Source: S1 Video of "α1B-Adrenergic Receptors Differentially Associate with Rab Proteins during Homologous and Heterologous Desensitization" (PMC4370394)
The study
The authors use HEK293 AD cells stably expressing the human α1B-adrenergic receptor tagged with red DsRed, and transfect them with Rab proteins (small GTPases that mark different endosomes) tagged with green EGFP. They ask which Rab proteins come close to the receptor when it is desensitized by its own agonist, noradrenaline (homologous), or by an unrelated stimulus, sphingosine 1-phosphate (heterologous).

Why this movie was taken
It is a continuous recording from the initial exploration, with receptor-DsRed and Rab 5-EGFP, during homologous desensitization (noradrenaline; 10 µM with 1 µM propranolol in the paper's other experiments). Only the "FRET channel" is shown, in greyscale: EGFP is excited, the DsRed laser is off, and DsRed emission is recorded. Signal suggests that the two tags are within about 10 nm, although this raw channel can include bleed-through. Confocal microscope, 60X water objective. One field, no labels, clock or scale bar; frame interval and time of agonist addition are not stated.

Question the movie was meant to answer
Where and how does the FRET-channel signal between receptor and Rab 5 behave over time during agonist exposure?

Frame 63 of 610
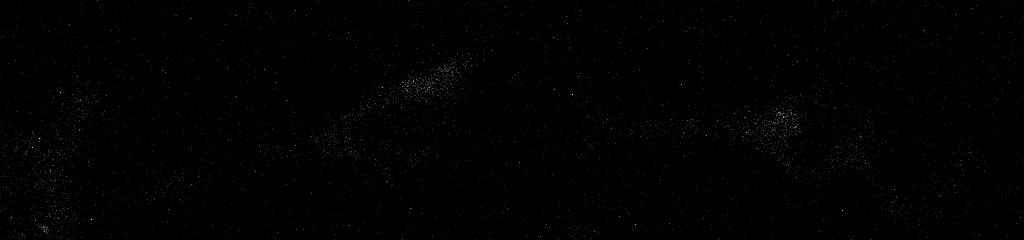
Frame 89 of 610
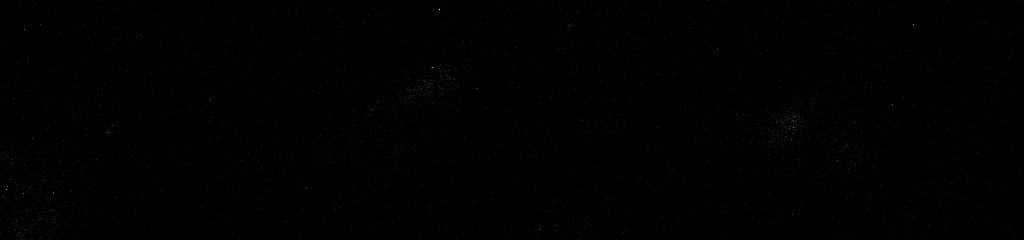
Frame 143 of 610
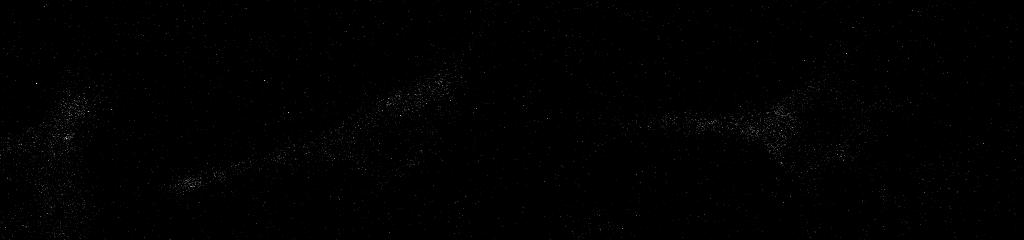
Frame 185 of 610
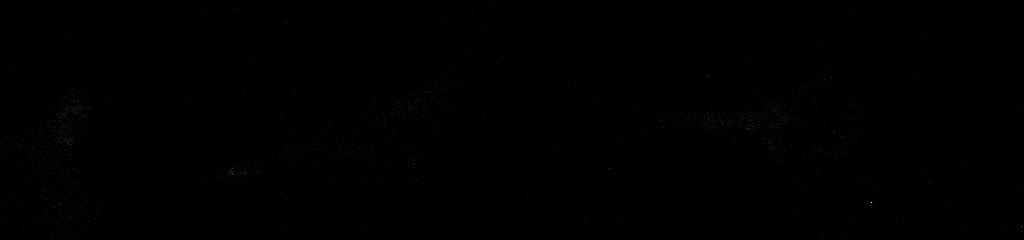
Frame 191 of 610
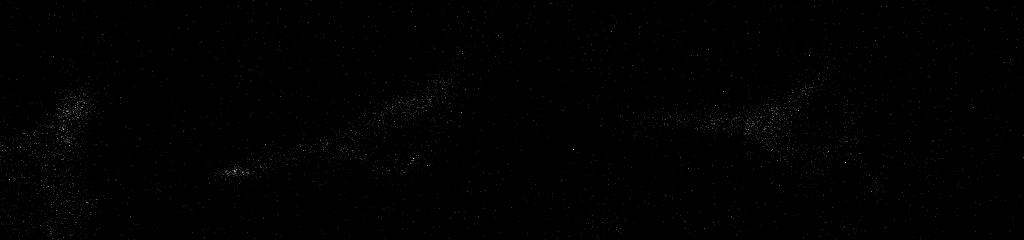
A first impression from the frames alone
Two quiescent cells start to contract in the same window, possibly some frames after the focus disturbance. Seen: processes hold still until focus is lost at about frames 87-89. When focus returns at 139-143, the central tip lies nearer the cell body and then moves fast until about 174. Carrying that early pace back to the old process end puts the start inside the defocused window, probably nearer its second half. Known: Gq-coupled receptors can drive calcium- and RhoA-dependent actomyosin contraction. Inference: the focus loss may mark agonist addition, with contraction following after a lag. Shape change could then be a better hidden readout of receptor activation than the FRET channel in this movie.

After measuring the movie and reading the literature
Resting cells begin shrinking around a focus disturbance
In one film, two of three cells sit still, then begin pulling in their long arms around a brief loss of focus, most likely towards its end, and keep shrinking; whether the drug caused this cannot be told, because the time it was added is unknown and there is no untreated film.

What cannot be tested comes first. The file gives no time of drug addition and no frame interval, and there is no vehicle or blocker film. Whether noradrenaline caused what follows therefore cannot be told.

What is seen is sound. Two of the three cells hold their processes still for 80 frames. Over frames 82-97 focus is lost; at 138-141 it snaps to a lower plane in all three cells together. From the first sharp frames the central tip is about 20 pixels nearer its body, moving about 1.2 pixels per frame. It leaves a thin fibre behind, and retraction lasts to the end. The third, left-hand cell barely shifts.

This is not a trick of focus. At another plane change, frame 277, the tip does not jump. When the plane resembles the original again, the right cell body has moved 34 pixels one way, a small object below it 41 the other, and the left cell 5.

When did it begin? Carrying the central tip's early speed back gives frame 122 (95% 116-128), but longer fits give 113 or 99. Two landmarks can be followed directly through the blur. The right cell's far end has moved about 3-6 pixels by 117-137, the small object 4; just after 138 they are 9 and 14 pixels from rest. So clear motion starts late in the window, as the first reader guessed, but close to the second focus step.

That matters for cause. If the drug went in at the first disturbance, there was a lag; if at the second, almost none. Handling alone could also loosen these weakly attached cells. Two more facts count against a simple agonist story: one cell in three did not retract, and signal is present at frame 1 although the paper's baseline panel is dark, so agonist may already have been there, unless this is bleed-through or scaling. I give agonist-triggered contraction about 50%.

The calcium part of the proposed mechanism is doubtful: in HEK293 cells with the NK1 receptor, contraction needs Rho, ROCK and MLCK but not phospholipase C or calcium. The nearest paper opened shows GPR55-expressing HEK293 cells rounding up within about 5 minutes through RhoA and ROCK. Only a possible α1B example, in two cells, is left as new.

The paper mentions only 'intermittent flashes'. In this file cell brightness follows the empty background frame by frame (r 0.82-0.96), with near-saturated maxima throughout, which suggests display scaling. Shape is the sturdier measure here, but not a proven readout of receptor activation.

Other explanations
Main explanation about 50%. Rivals:
1. Handling alone (liquid, shear, cooling, knock) loosens weakly attached processes, about 27%. For: clear motion appears close to the second focus step; retraction fibre; no vehicle. Against: sustained for about 470 frames, with renewed speed near 215-275.
2. Agonist present before frame 1, with delayed, spontaneous or light-driven contraction, about 15%. For: signal at frame 1. Against: 80 still frames and onset inside the disturbance.
3. Mainly one cell contracting and dragging its neighbours, about 6%. For: lower and far objects converge on the right cell. Against: central cell has its own free tip.
4. Focus illusion or stage drift, about 2%. Against: no tip jump at the frame-277 plane change, same-plane displacement in opposite directions.
Items 1 and 3 may add to the main explanation.

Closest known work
Nearest: PMC9504244 (opened by passages): agonist rounds up GPR55-expressing HEK293 cells, maximal at about 5 min, about 80% of cells, RhoA/ROCK-dependent, absent in vector cells. Same: contraction of receptor-expressing HEK293. Differs: other receptor, and it has controls. Left as new here: only a possible α1B example, live, in 2 cells.
PMC3179504 (opened): HEK293-NK1R contraction and blebbing needs Rho, ROCK and MLCK, not PLC, calcium or PKC. Differs: blebbing, not process retraction.
PMC3443220 (opened): same system, ROCK inhibitor blocks blebbing.
PMC5641356 (opened): S1P/S1P3 neurite retraction by RhoA/ROCK within 15 min; closest in form, but neurons.
PMC10707169 (opened by keyword): later α1B work; no shape readout in the passages returned.
PMC4053326 (abstract only): α1A, RhoA/ROCK, heart contractility.
Nine searches of open titles and abstracts found no α1B-driven process retraction in HEK293; this cannot exclude paywalled reports.

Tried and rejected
Perinuclear spot of the right cell as a clock: jumps 782 to 756 at 138-149 with the plane. Upper thread: its loss at 138 is focus; its later move 570 to 605 is real. Right far-end back-fit: loose (117; 16-84% 107-128) and unstable to frame 199; direct in-window position used instead. Right far end at 93-116 and after 296 is too noisy to use. Central tip inside the window: hints only. Whole-field drift and focus illusion rejected. First phase-correlation run failed on a software argument and was replaced. Raw brightness rejected as readout.

